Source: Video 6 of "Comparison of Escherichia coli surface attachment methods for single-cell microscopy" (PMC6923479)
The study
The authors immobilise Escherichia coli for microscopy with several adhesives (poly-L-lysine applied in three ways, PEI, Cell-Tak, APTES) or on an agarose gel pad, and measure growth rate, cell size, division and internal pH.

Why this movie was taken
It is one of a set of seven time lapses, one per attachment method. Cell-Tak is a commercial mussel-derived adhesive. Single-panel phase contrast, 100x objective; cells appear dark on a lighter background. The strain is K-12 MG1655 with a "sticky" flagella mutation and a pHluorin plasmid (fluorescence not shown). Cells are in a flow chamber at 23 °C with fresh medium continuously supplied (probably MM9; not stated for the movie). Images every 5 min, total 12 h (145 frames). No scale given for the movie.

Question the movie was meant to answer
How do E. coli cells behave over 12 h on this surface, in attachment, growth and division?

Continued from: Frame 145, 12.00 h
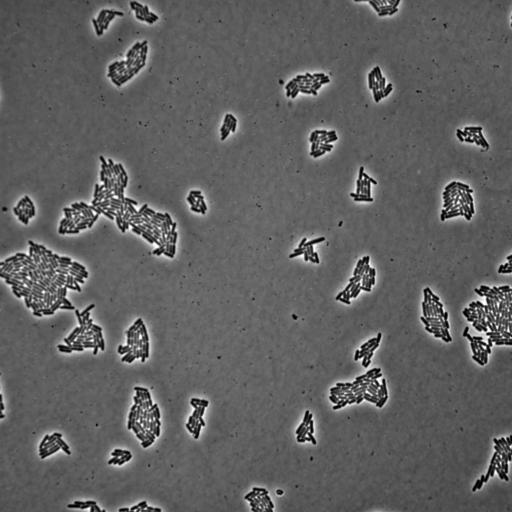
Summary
*E. coli* rods lengthen by side-wall synthesis, split at a mid-cell septum and keep their daughters beside them, almost certainly pressed between glass and an agarose gel pad. About forty scattered cells lie flat at 0 h. By 0.75–1.67 h, notched rods lengthen freely, then break within five minutes into angled or staggered sisters whose end-to-end distance falls by about 10–20%. Further turning, some of it equally sudden (2.25, 4.75, 6.42 h), packs sisters side by side, so most lineages are two- to four-cell microcolonies by about 3.2 h. Repeated growth, septal break and realignment builds flat rafts by 6–9 h. In the largest, growth turns rods steeply, opens gaps and refills them (8.83–11.75 h), so cells are held but yield to growth. Founder families meet in the right-hand colony by about 8.25 h, beside the large cluster at 11.42 h, and elsewhere by 12.00 h. Families end at fewer than ten cells to about a hundred. Colony areas grow about 5- to 20-fold, so mean doubling is about 2.6–3 h in the fastest families, typically 3–4 h, and 5–6 h in the slowest.

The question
The movie answers it for this preparation, though probably not for Cell-Tak: file order and the 10 h length of the first supplementary movie place this one seventh, the gel pad. Retention is nearly complete: founders in the 0.00 h frame remain traceable as colonies at 12.00 h, and between successive frames no isolated cell vanishes; the only one to appear apart is the central daughter swinging out near 6.5 h. In the study's Cell-Tak movie, by contrast, about a hundred isolated cells appear and thirty vanish, daughters swing, and families stay loose. Frames five minutes apart could still miss a lost daughter, and drift carries edge cells out of view. Growth and division continue throughout but unevenly. Retention brings crowding, obvious in the merged rafts at 12.00 h, which limits long single-cell tracking. The movie alone cannot separate gel pressure from cell adhesion, including the "sticky" flagella.

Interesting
1. Daughters break by slipping sideways, even in isolated cells (1.33 h). Between glass and agarose, polar adhesion plus elongation is reported to make sisters buckle [PMC5856753], and sliding on agar depends on cell–gel interaction [PMC2818839]. I am sure of the pattern, less of the cause: the outer poles come closer on release, which fixed ends alone would not give. Test with fast imaging, a septal label and adhesion mutants under gels of different stiffness.

2. Families grow unequally, and the central lineage slows after about 9.5 h despite growing briskly earlier. This could reflect inherited physiology, plasmid burden or local contact with the gel. Size differences are clear, causes unknown. Test with lineage tracking, pHluorin and plasmid-copy readouts, and plasmid-free cells.

3. Large rafts show no evident second layer, relieving pressure by rotation, gaps and edge growth; one interior rod looks upright from 10.92 h to about 11.75 h. Under agarose, rafts are known to invade the gel beyond a size set by its stiffness [PMC4208374] and by adhesion [PMC5856753], so this raft may be near that limit. I am moderately sure of the flatness, since phase contrast shows height poorly. Test with confocal imaging of larger colonies.

